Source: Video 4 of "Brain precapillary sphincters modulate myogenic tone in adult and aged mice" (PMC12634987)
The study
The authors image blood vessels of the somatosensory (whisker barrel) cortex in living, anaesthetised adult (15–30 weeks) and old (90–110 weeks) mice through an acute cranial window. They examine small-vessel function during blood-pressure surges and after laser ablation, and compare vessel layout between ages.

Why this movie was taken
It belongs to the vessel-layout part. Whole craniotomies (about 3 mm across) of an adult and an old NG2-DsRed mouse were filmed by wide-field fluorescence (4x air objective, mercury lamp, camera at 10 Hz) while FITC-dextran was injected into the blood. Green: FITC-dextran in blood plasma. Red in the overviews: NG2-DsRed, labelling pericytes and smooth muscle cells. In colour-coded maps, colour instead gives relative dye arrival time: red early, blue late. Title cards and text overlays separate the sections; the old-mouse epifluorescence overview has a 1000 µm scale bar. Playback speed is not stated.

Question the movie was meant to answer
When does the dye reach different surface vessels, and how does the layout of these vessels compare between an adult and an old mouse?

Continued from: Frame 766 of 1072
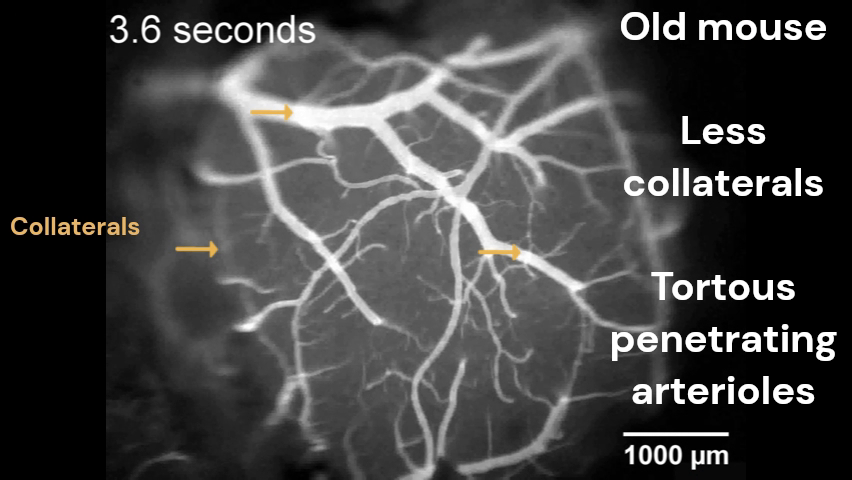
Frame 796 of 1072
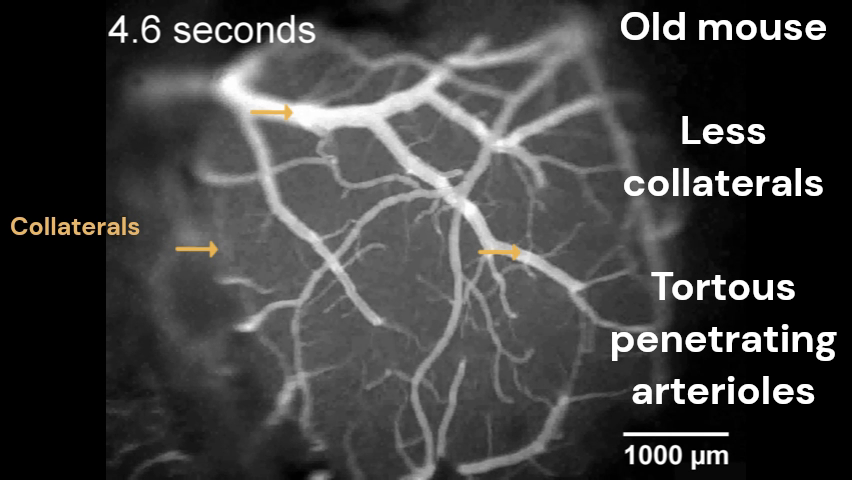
The old mouse's veins now carry the tail of the first FITC-dextran pass while its arteries refill with cleaner plasma. From 3.6 to about 4.2 s the central artery and its divisions dim further, and the side branch crossing the long tributary now dims too. Its lasting brightness was therefore probably delayed clearance, so a second supply is no longer needed to explain it. Where the central artery crosses the tributary, its dimmer blood partly masks the bright vein, supporting the artery's more superficial course.

Venous washout is slower: the tributaries lose some brightness while the trunk remains near saturation, probably because it pools late outflow from many routes. By 4.6 s the arterial decline has levelled off. Arteries and tissue both look slightly brighter, but by a similar proportion, so display rescaling could explain this as well as recirculating dye.

The inner bridge fades with its feeders and keeps its patchy outline, with no retained plug. That still favours readier exchange than in the adult's slow collateral, although its low signal limits the comparison.

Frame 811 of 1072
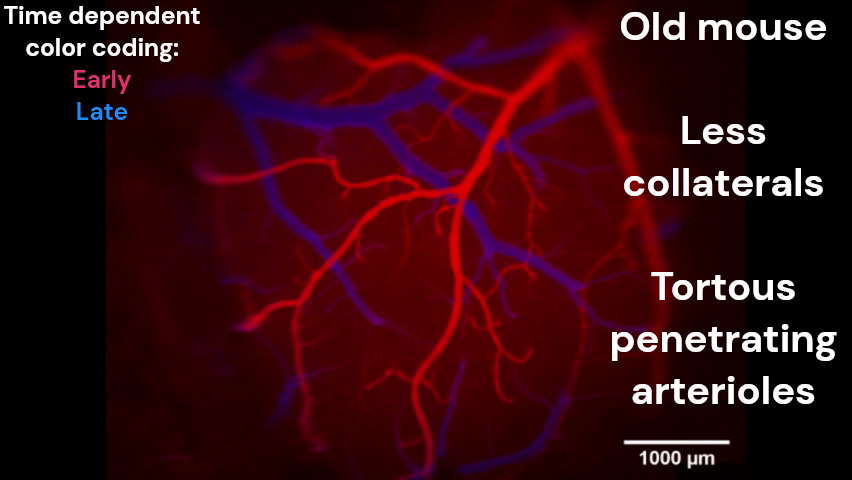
The old mouse's arteries and veins move closer in brightness between 4.6 and 5.0 s, as the FITC-dextran bolus spreads out, while the trunk stays bright. Arteries and tissue appear brighter, but the rise comes in one step and lifts the dark margins too, so it is mostly rescaling of the display and is weak evidence for recirculation. The recording is then collapsed into an arrival map, which shows no new flow: the large feeder and its divisions fill early, the trunk and its tributaries late.

The inner bridge is coded early along its visible length, unlike the adult's late-coded collaterals. This fits brisk filling from early-filled ends, with little plasma trapped between them.

The coiled vessel beside the trunk is coded late where it joins the trunk, which agrees with a small venous tributary overlying an arterial bend. No early line follows the trunk's edge either, which favours unmixed laminar streams as the source of its bright margins. Some fine curls along the arteries are also late and probably venules, but several early hooks remain, consistent with tortuous arterioles.

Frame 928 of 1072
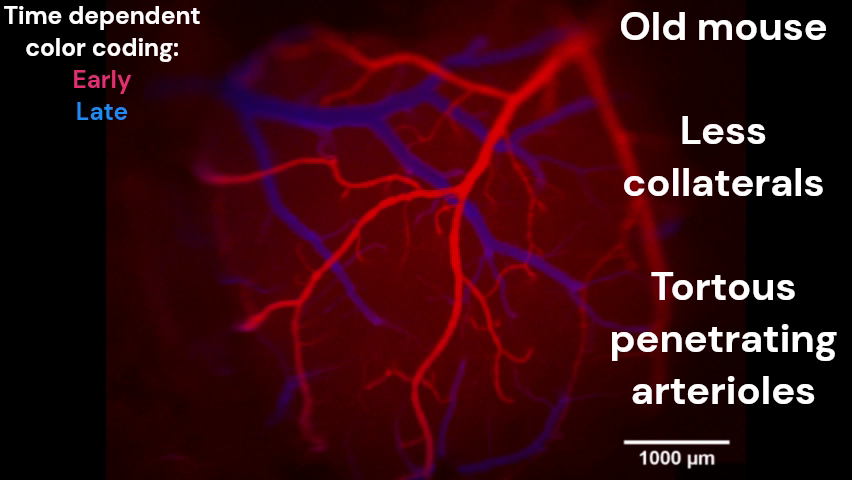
The old mouse's circulation did not visibly change, because this is the same arrival map held on screen. It adds no evidence about flow or vessel tone, but the filling order can be read more closely.

Two arterial side branches running toward the edge of the territory are coded early along most of their length, then shift later at their outermost tips. FITC-dextran probably reaches or clears these distal ends with a delay, although overlap with a vein at the blurred margin could give the same mixed code. A faint, broken, fairly early vessel runs between these two branches and is probably the edge bridge that earlier brightened only weakly. Its dimness may mean a narrow lumen or simply poor focus there, so its flow cannot be ranked against the inner bridge.

Bridges missed at such margins could lower the collateral count, so the "less collaterals" caption is plausible here but not established by this map alone.

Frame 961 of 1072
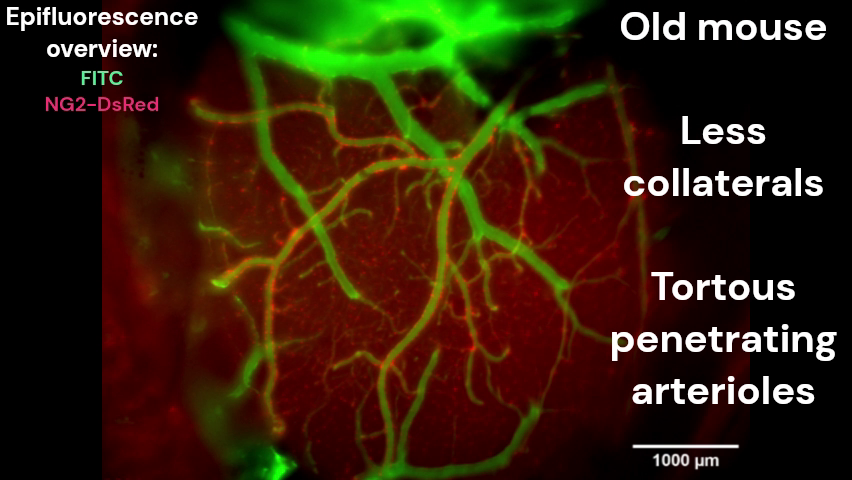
The old mouse's vessel walls now support its flow-based artery–vein map. NG2-DsRed lines the early-filling central artery and its divisions, as expected from smooth muscle, while the late-filling trunk and tributaries show mainly FITC-dextran. This overview adds no arrival times.

The inner bridge carries beaded DsRed between its two early-filled ends, so it is probably a muscular arterial collateral. A faint DsRed-dotted line also joins the outer parts of the two arterial side branches, strengthening the case for the edge bridge. Several hooked arterial offshoots carry DsRed too, but neighbouring curls lack it and are probably venules, so not every bend marks a tortuous arteriole.

Intense dextran haze now surrounds the trunk, and the feeder's upstream part and its first branch, clear in the arrival map, are lost in darkness. Leaked dye and overlying blood from the window margin could explain this, although focus, display saturation or a changed field could too. Lost perfusion cannot be inferred.

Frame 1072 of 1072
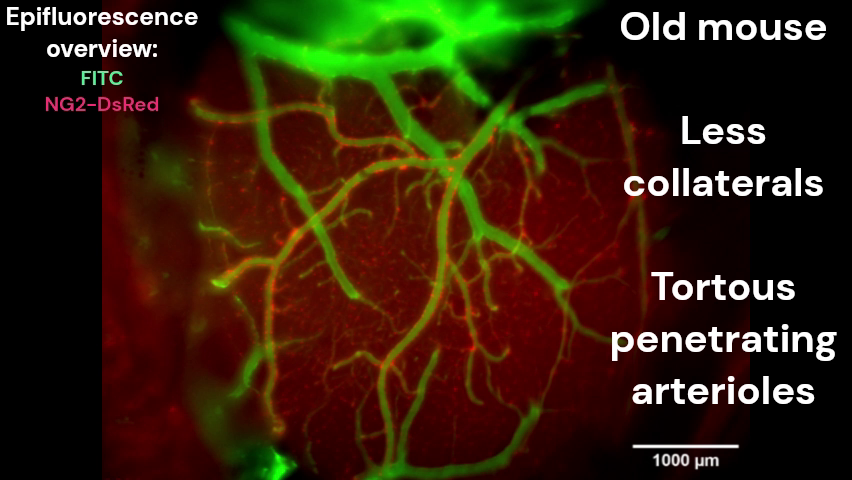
The old mouse's vessels did not visibly change: plasma signal, mural-cell signal and calibre are identical because this is a held overview, so it says nothing about whether flow, vessel tone or barrier leakage stayed steady.

The held view does clarify a vessel that could pass for a vein-to-vein link. A thin vessel with NG2-DsRed along it runs from near the tip of a trunk tributary to a separate vein at the far edge of the territory. In the recording it filled from an edge artery before either vein carried dye, so it is a thin artery passing the venous ends, not a drainage route.

Across the movie, both animals fill arteries before veins within roughly one to two seconds. Some of the adult's bridges trap or only slowly exchange plasma, whereas the old mouse's inner bridge clears with its feeders. Fewer collaterals and hooked arterioles in the old cortex are plausible, but one animal per age and unequal visibility leave an age effect unproven.

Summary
Muscular pial arteries distribute blood across the cortex, arterial bridges link their territories, and veins collect outflow after it crosses the microvessels. In the adult, FITC-dextran fills arteries by 0.6 s, then the tissue haze. The venous trunk is filling by 2.0 s and outshines the arteries by 2.6 s. From about 4.6 to 10.0 s most vessels hold nearly steady relative brightness, as expected once labelled plasma recirculates. One collateral keeps concentrated first-pass plasma throughout. In its thin neighbour, dye creeps at about 0.1 mm/s from the neighbouring branch toward the central artery, reaching the far end by about 9.3 s. Nearly balanced pressures at their ends probably explain such slow exchange.

In the old mouse, arteries are bright by 0.2 s, venous margins begin to fill by about 1.2 s and the trunk by 1.6 s. Veins outshine the arteries by 3.6 s, and arteries dim further until about 4.2 s. Its inner bridge fills from both ends by about 0.8 s and fades with its feeders.

NG2-DsRed lines early-filling arteries and most bridges, while the late-filling trunks show little. No vessel visibly changes calibre, so the movie shows transit through a fixed layout, not regulation.

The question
Partly answered. Arrival order is clear: arteries fill before veins in both animals, with a lag of roughly one to two seconds (frames 211 and 706; maps at 475 and 811). Several adult bridges are late despite being arterial (475, 544). Clock zeros and injections may differ, so absolute times cannot be compared between ages; display scaling also changes over time, so only relative brightness is informative.

For layout, the authors mark nine adult sites (319) but only three old ones (766), one of them ambiguously on the trunk. Hooked early-filling offshoots fit tortuous arterioles (811, 961), but their deeper course is unseen. The difference is visible for these two animals; one per age, with unequal visibility, cannot establish ageing as its cause.

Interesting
1. Two parallel adult bridges between the same territories fill from opposite ends: the wide collateral from the central artery by about 4.6 s (229), the thin one toward it until about 9.3 s (394). One steady pressure difference does not easily explain both. The directions are clear; the cause is not. Track red cells in both by two-photon imaging, then occlude one feeder and see whether both flow the same way.

2. Venous trunks fill with bright margins and darker cores in both animals (211, 706). Unmixed streams from fast and slow tributaries could make one vein report the transit of several territories. I am fairly confident: in the old mouse one edge stream starts at the mouth of a small venule. Fast cross-sectional imaging, with selective occlusion of one tributary, should remove its stream.

3. The wide collateral's trapped column extends slightly back toward the central artery between 6.4 and 7.6 s (319), opposite to its entry. It may be the slow to-and-fro flow reported in unobstructed collaterals (PMC6695737), which would leave its wall under low, changing shear. Confidence is low, because the signal is saturated. Longer, unsaturated recording of red-cell direction would show whether flow alternates.

